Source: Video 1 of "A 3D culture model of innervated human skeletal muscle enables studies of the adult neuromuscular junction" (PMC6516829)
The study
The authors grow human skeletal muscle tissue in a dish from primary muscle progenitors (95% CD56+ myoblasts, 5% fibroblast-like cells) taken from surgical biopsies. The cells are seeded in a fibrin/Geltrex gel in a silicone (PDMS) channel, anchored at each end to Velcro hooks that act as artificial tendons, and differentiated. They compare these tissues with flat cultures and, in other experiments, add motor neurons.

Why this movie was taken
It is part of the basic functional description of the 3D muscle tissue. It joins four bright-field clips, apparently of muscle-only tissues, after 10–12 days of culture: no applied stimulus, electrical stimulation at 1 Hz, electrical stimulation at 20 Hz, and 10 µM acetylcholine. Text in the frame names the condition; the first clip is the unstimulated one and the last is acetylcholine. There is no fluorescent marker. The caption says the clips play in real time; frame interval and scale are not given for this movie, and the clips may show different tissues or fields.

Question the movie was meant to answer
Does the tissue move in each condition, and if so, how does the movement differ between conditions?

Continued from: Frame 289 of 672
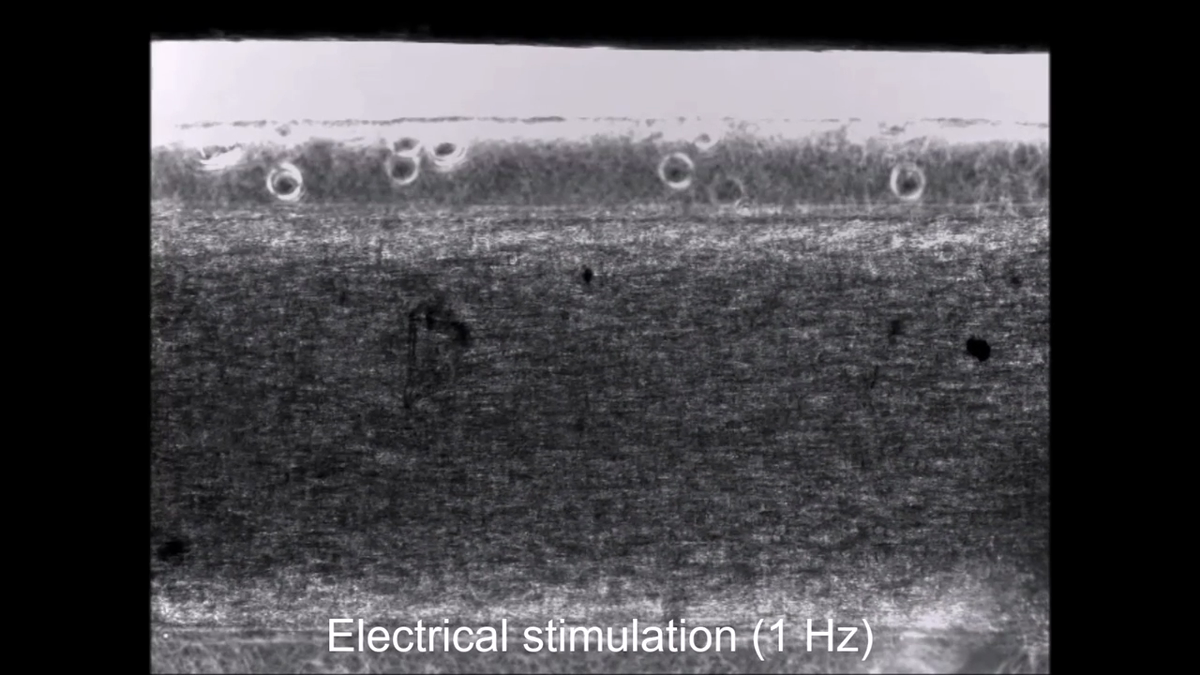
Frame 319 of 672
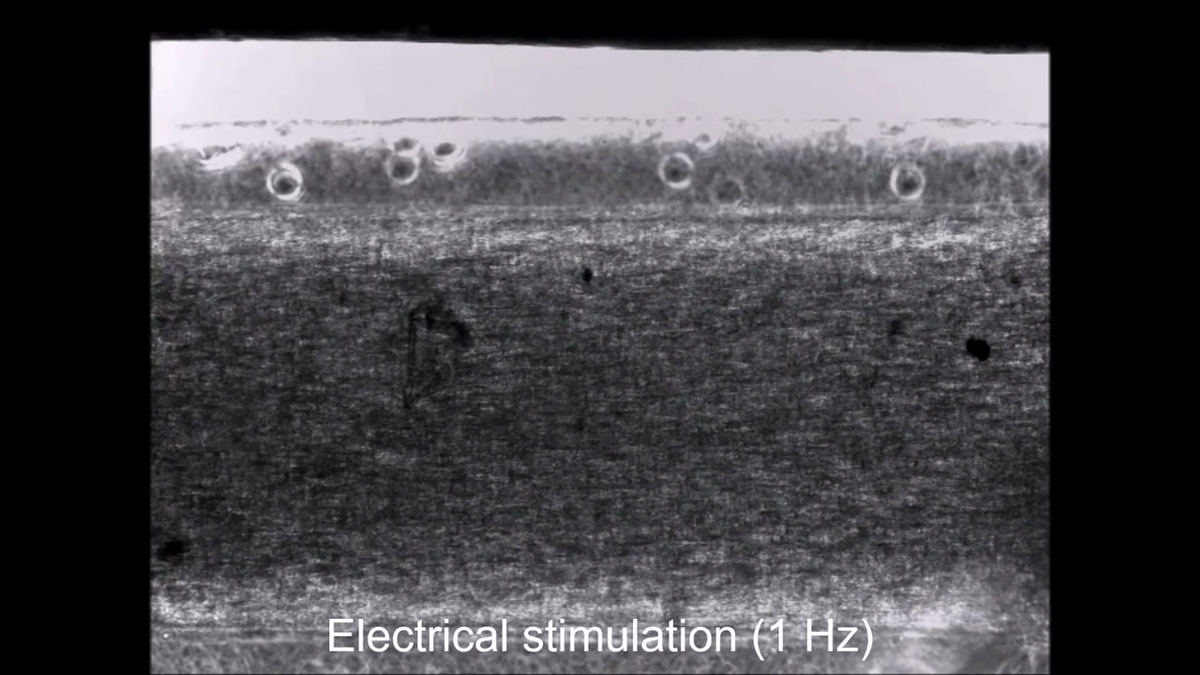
The myotubes fire and relax once more. From rest, the tissue specks and the lengthwise streaks jump at about frame 290 in the same direction as before and by a similar small amount, reach full displacement by about 295, are halfway back by about 303 and settle slowly until the end, while the ringed bodies outside do not move.

This rise comes about 31 frames after the last, close to one second at an ordinary video rate, which strengthens the case for one contraction per pulse.

The long, slowing return suggests that SERCA lowers calcium enough for most crossbridges to detach well before the next stimulus, and no extra, unpaced twitch appears between pulses. The strip nevertheless ends a few percent of a twitch short of the rest position it held around frame 225. That is too little to call summation or contracture, but some residual tension or creep of the matrix may be carried from one cycle to the next.

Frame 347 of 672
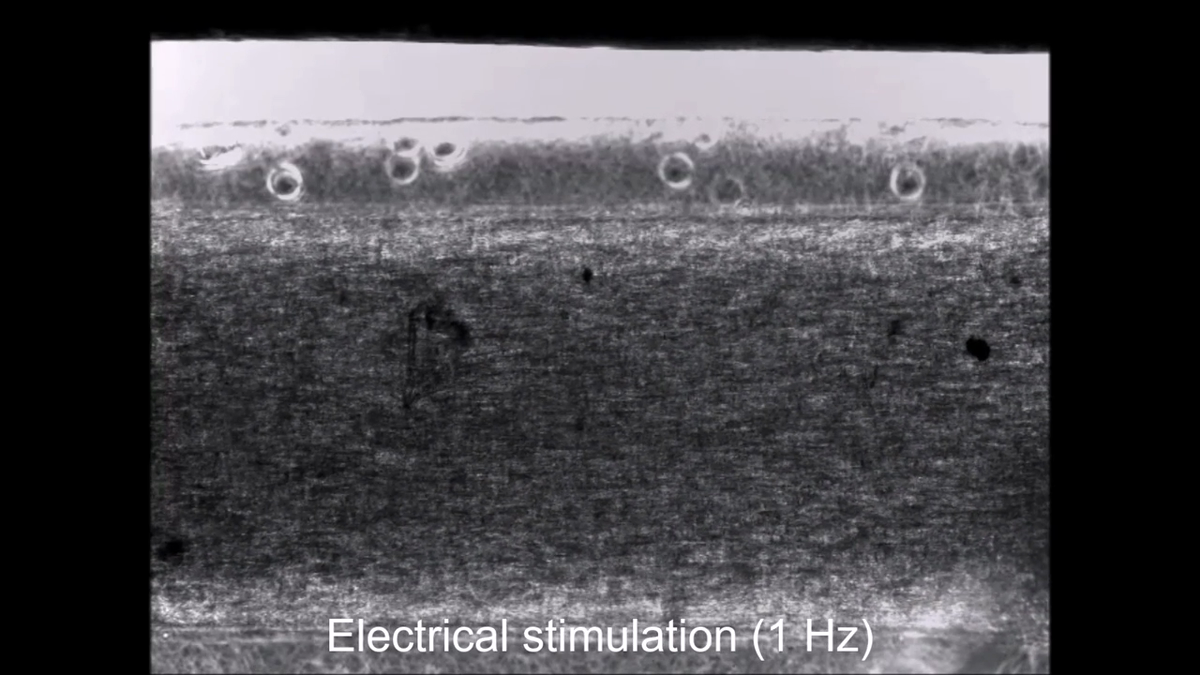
The myotubes twitch once more and largely relax. The tissue specks and the folded structure start near rest, are displaced together within five frames toward the margin with the ringed bodies and somewhat less along the strip, and begin to return at about frame 327. They are halfway back by about 332 and then settle ever more slowly to the end. The ringed bodies again hold their places.

This rise falls about 30 frames after the previous one, so the case for one contraction per pulse rests on several cycles. The spacing has shortened a little from each twitch to the next, from about 34 to 30 frames, and the twitches have become slightly briefer, so the pacing or the playback speed is probably not quite constant. The resting position also sits about a tenth of a twitch further toward the contracted side than around frame 225. With less time between twitches, relaxation may no longer finish before the next pulse, although slow slackening of the matrix would look the same. The displaced position reached is almost unchanged, which suggests that much the same myotubes are recruited each time and that sarcoplasmic reticulum calcium is sufficiently restored between pulses.

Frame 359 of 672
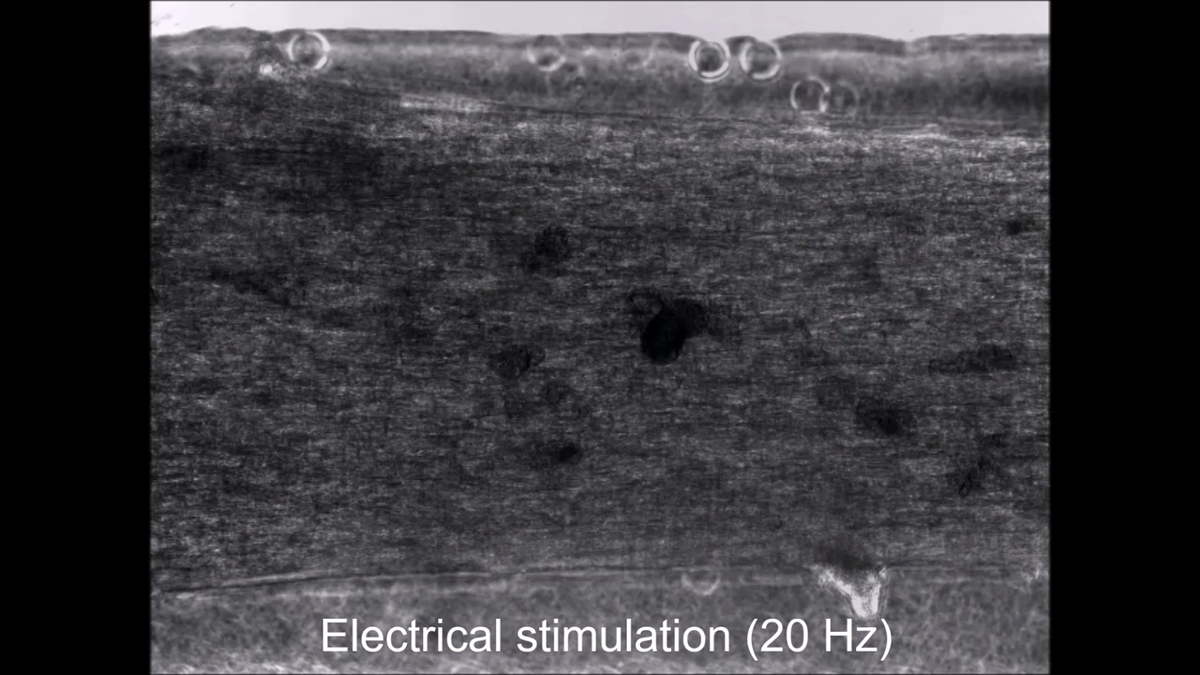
The myotubes in the 1 Hz strip start another twitch just before that clip ends. The specks and folded structure shift together toward the margin with the ringed bodies, and somewhat less along the strip, while the ringed bodies stay put. The rise is visible by frame 349, roughly 29 frames after the last one, which fits continued pacing, and it reaches the usual displaced position by about 353. The tissue is still displaced at frame 357, where the label already reads 20 Hz, so that displacement is probably the 1 Hz twitch, not a 20 Hz response. The cut comes just as relaxation begins.

The movie now shows another field, possibly another tissue, again with lengthwise streaks consistent with aligned myotubes. A single frame cannot show whether they are relaxed or already contracting. At 20 Hz, pulses arrive every 50 ms, well before the 1 Hz twitches had relaxed if playback is at ordinary video rate. Calcium should then be released again before SERCA clears it, so twitches would sum toward a fused tetanus, seen as held displacement with little or no ripple.

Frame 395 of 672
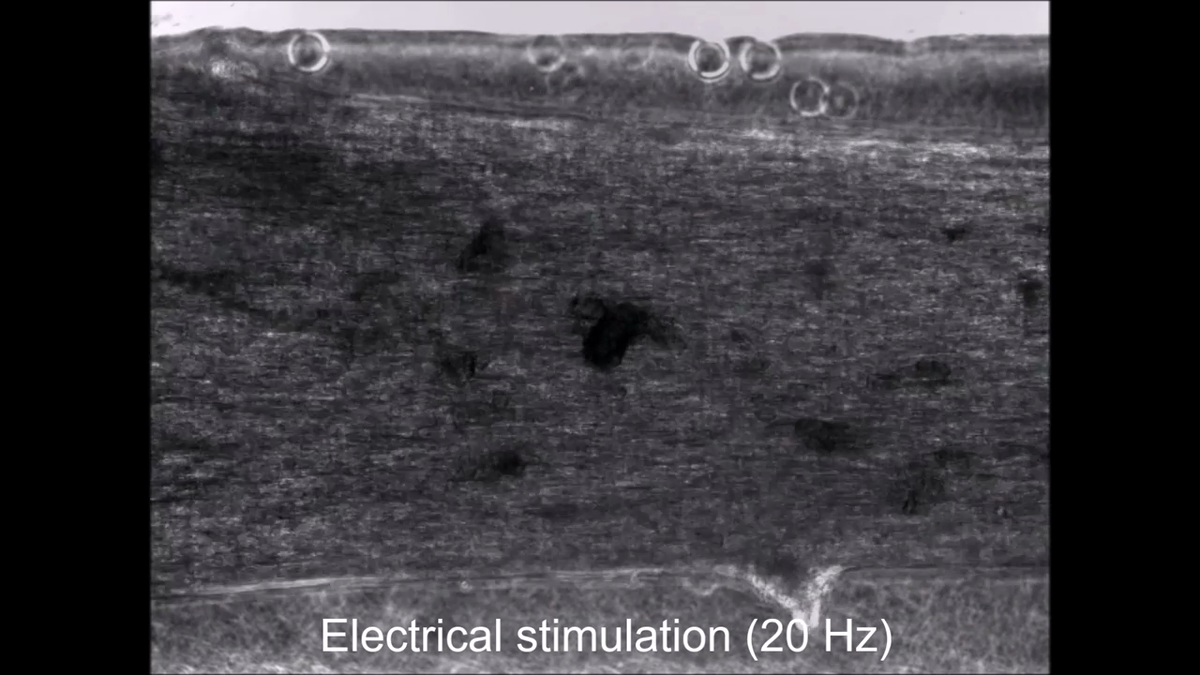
The myotubes go from rest to a strong contraction, pulling the strip along its own axis. The specks hold still until frame 389, so the strip in the last note was relaxed and the pulse train probably had not begun. By frame 395 all the specks have moved lengthwise the same way, much farther than in the 1 Hz twitches, though tissue and magnification may differ. The ringed bodies outside stay put, and the bright fold at the opposite margin is dragged along and splayed open, so the muscle is deforming its own edge.

The specks move by broadly similar amounts, so this segment is mainly being hauled toward one end, probably because pull or compliance is uneven along the strip. At ordinary video rate, six frames would hold about four pulses, enough for repeated calcium release to outrun SERCA and for twitches to begin summing. Whether they fuse into tetanus depends on whether the displacement is held.

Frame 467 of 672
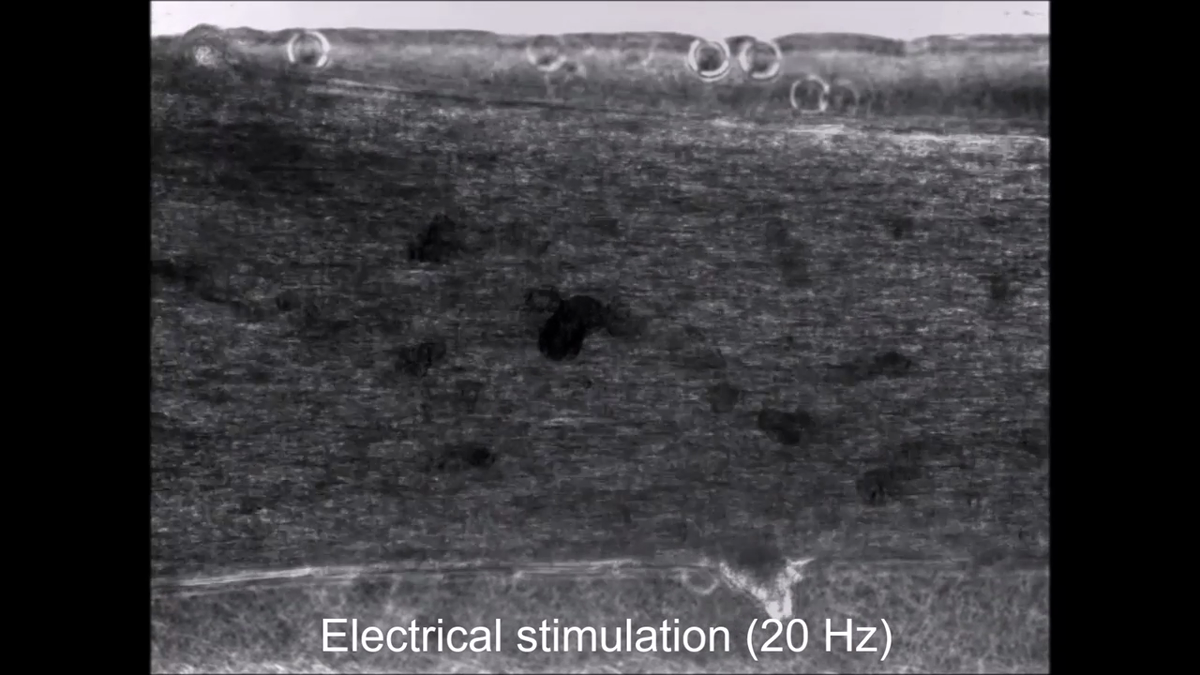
The myotubes fuse their responses into a sustained contraction, then start to relax. After frame 395 the specks are hauled further lengthwise in the same direction, quickly at first and then ever more slowly, to more than a third of the strip's width. They still creep a little in the direction of pull between about frames 431 and 455, begin to slide back at about 458, and by frame 467 have returned about two-fifths of the way. The ringed bodies stay put.

This held plateau supports tetanus: each pulse probably releases calcium before SERCA has cleared the last release, so crossbridges keep cycling. The slowing rise fits force building against the stretched matrix and anchors until the two nearly balance. A small ripple at the pulse rate would be too fast for ordinary video to resolve, so complete fusion cannot be proved.

The bright marginal fold moves less than the core specks, suggesting that the edge is dragged along by contractile tissue deeper in. The plateau shows no sag, so the prompt return probably marks the end of the pulse train rather than fatigue, with SERCA lowering calcium and elastic recoil restoring length.

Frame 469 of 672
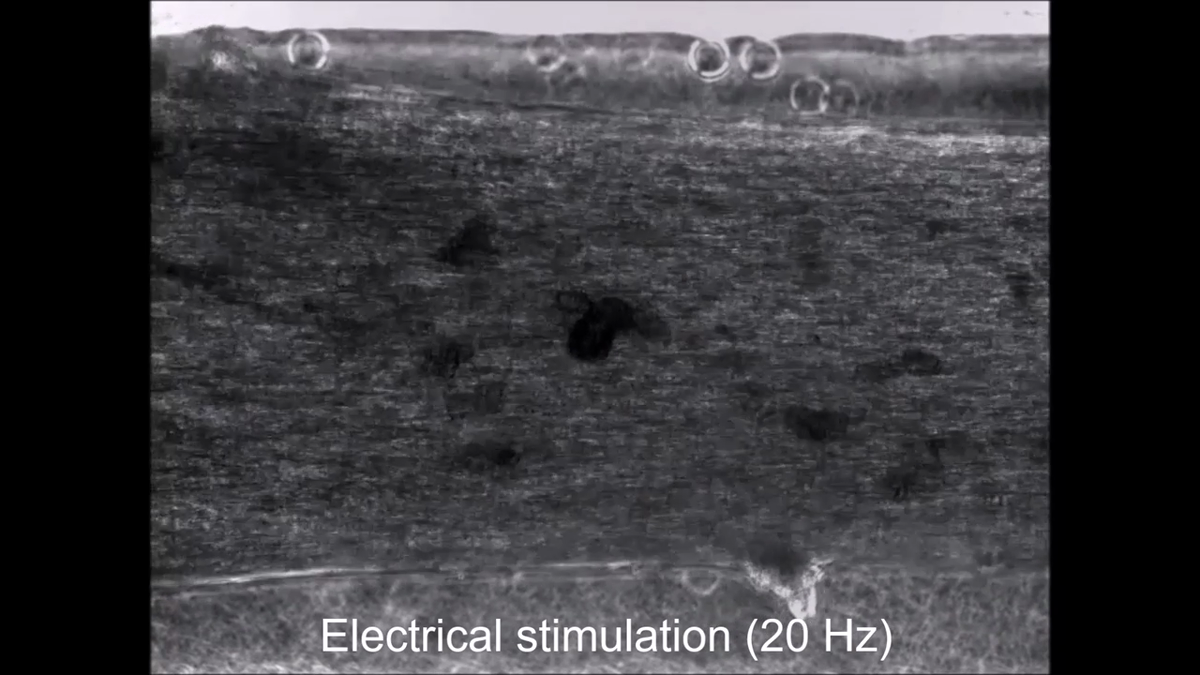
The myotubes are now in the fast part of relaxation. The tissue specks slide lengthwise together, continuing the return direction seen in the last note at about the same pace as in the frames just before, and cover about a sixth of the whole pull in these two frames. The marginal fold is carried back almost as far as the core specks, while the ringed bodies just outside the strip stay still.

The speed contrasts with the slow final approach to the plateau. It supports the end of the pulse train over fatigue, in which force would be expected to fade gradually. Once calcium release stops, SERCA probably lowers calcium enough for crossbridges to detach across many myotubes, and energy stored in the stretched matrix and anchors drives the recoil. In other skeletal muscle, relaxation from tetanus often begins slowly and then accelerates, and the return here also started gently before reaching this speed. Whether the strip regains its starting length is not yet shown.

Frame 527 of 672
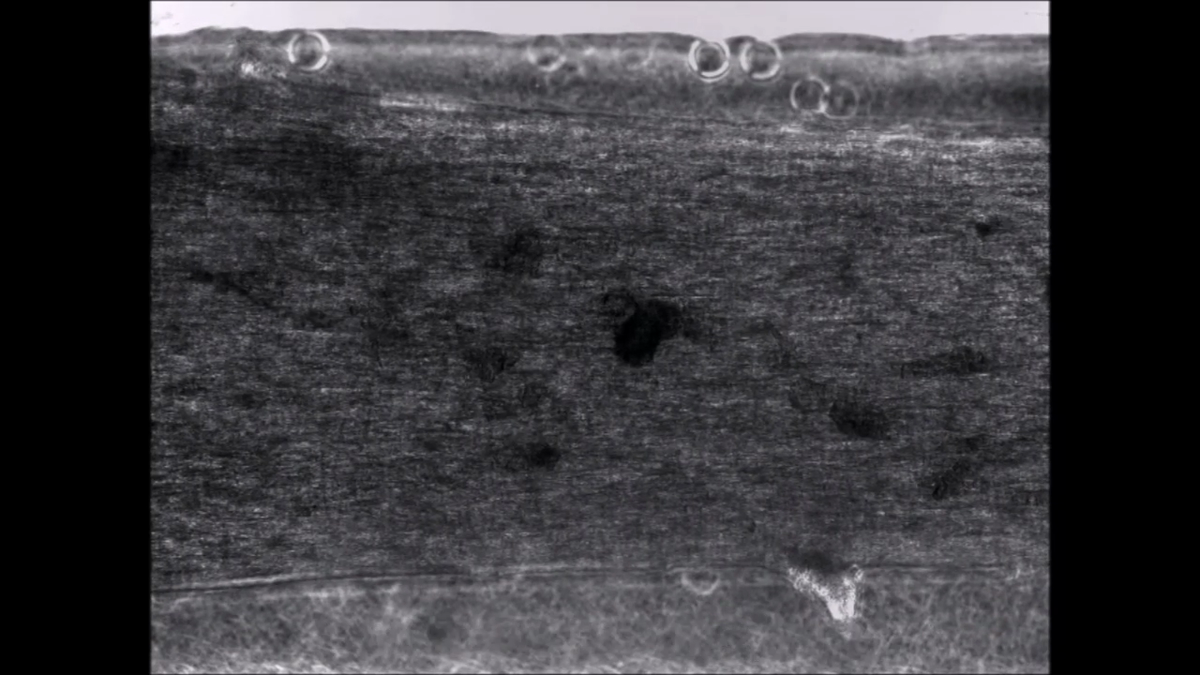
The myotubes go on relaxing, and the strip approaches a standstill short of where it started. The tissue specks keep sliding lengthwise in the recoil direction, check briefly at about frames 471–473, when the marginal fold even slips back a little, then resume and slow steadily until about 508, with only a faint creep afterwards. The ringed bodies stay fixed, and the core specks travel somewhat farther than the marginal fold and the opposite edge, as during the pull.

This slowing tail follows the fast phase in the last note. Most crossbridges have probably detached early as SERCA cleared calcium; the remaining creep fits viscous drag in the matrix and perhaps residual calcium or late-detaching crossbridges. The brief check could be a late, weak pull or elastic rebound, and is too small to call an after-contraction.

The strip still lies about a seventh of the full pull away from its position before stimulation. Since it is still creeping back, slow viscoelastic recovery is the simplest reason, but some lasting tension or permanent stretch of the matrix cannot be excluded.

The condition label is gone by frame 527, but the same tissue remains in view, so the caption change does not mark a response.

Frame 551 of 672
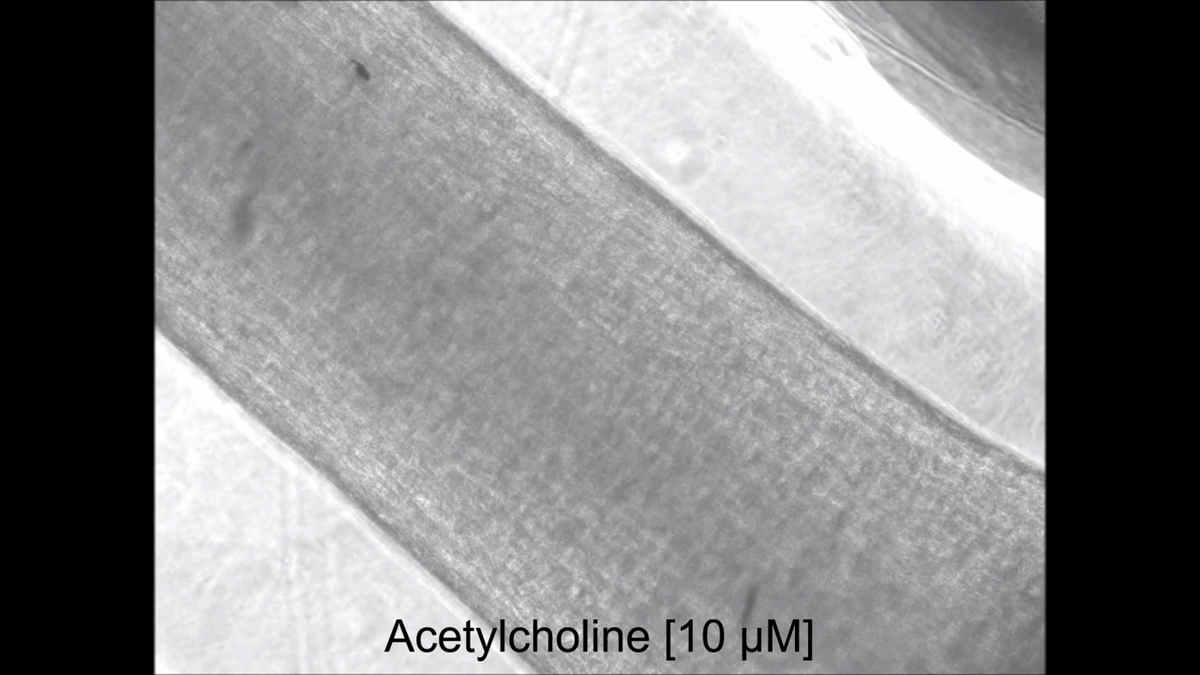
The 20 Hz clip ends with that strip at rest, and the movie cuts to a different field, possibly another tissue, labelled 10 µM acetylcholine. The oblique course and paler look of this strip are therefore not drug effects. Its myotubes show no contraction yet: from frame 531 to 551 the tissue specks, both smooth margins and the fine lengthwise streaks hold their positions.

Most likely the acetylcholine has not yet been added or has not reached enough receptors, since it must mix through the medium and diffuse into the matrix. A contraction already held steady would also look still, so only later movement can separate the two.

Acetylcholine tests a step the electrodes skipped. It should open nicotinic receptors on the myotube membrane, let in sodium and, if depolarisation reaches threshold, start action potentials and calcium release. In other skeletal muscle, prolonged exposure then desensitises these receptors. Movement here would suggest working receptors without a nerve.

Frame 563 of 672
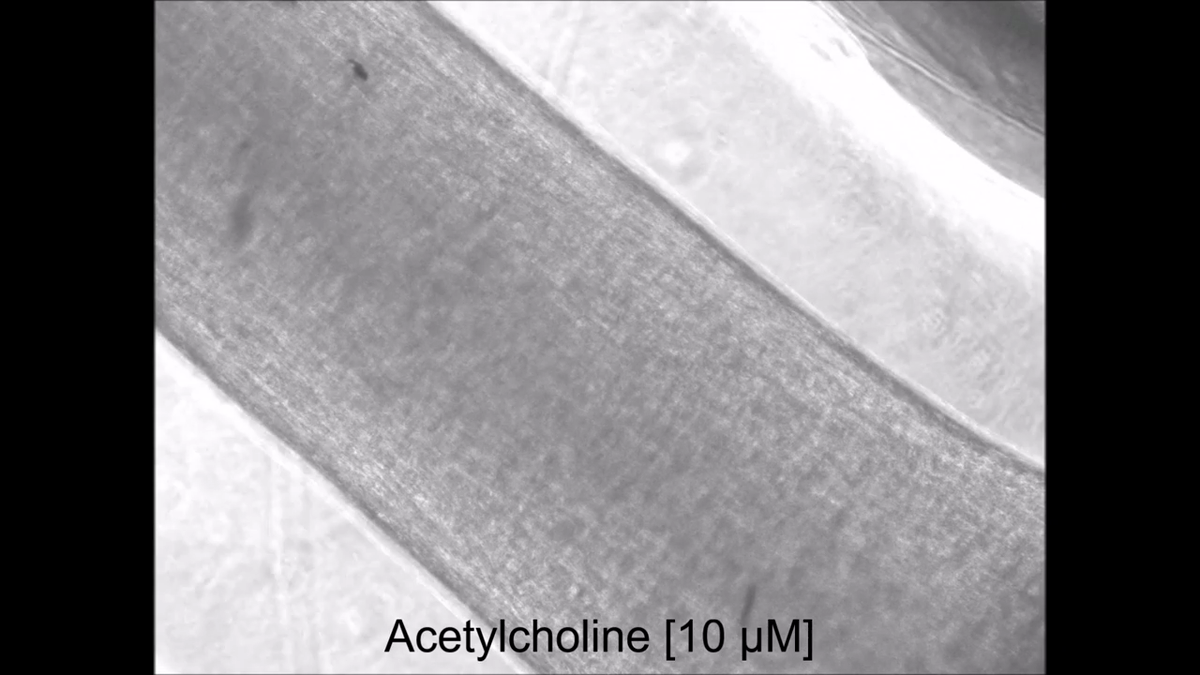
The myotubes may just be starting to pull, right after the bath around them appears to be disturbed, perhaps because acetylcholine is being added. From about frame 555 the pale surroundings brighten and lose detail, and by frame 563 much of that detail has returned. A ripple or tilt of the liquid surface would bend the transmitted light this way, so I would not read the brightening as muscle activity. No pipette is visible, so the addition is a guess.

The tissue specks hold still through the disturbance itself, then from about frame 561 begin to shift, most at one end and hardly at the other, while the bright spot outside the strip has settled back into place. The shift is only about half a percent of the strip's width, so a nudge from moving fluid could still explain it, but optical distortion should have moved the spot as well.

If this is the addition, the stillness before it was probably the pre-drug baseline, which makes an already held contraction less likely. Acetylcholine would still have to mix and diffuse through the matrix, reaching superficial myotubes first and opening enough nicotinic receptors to bring their membranes to threshold.

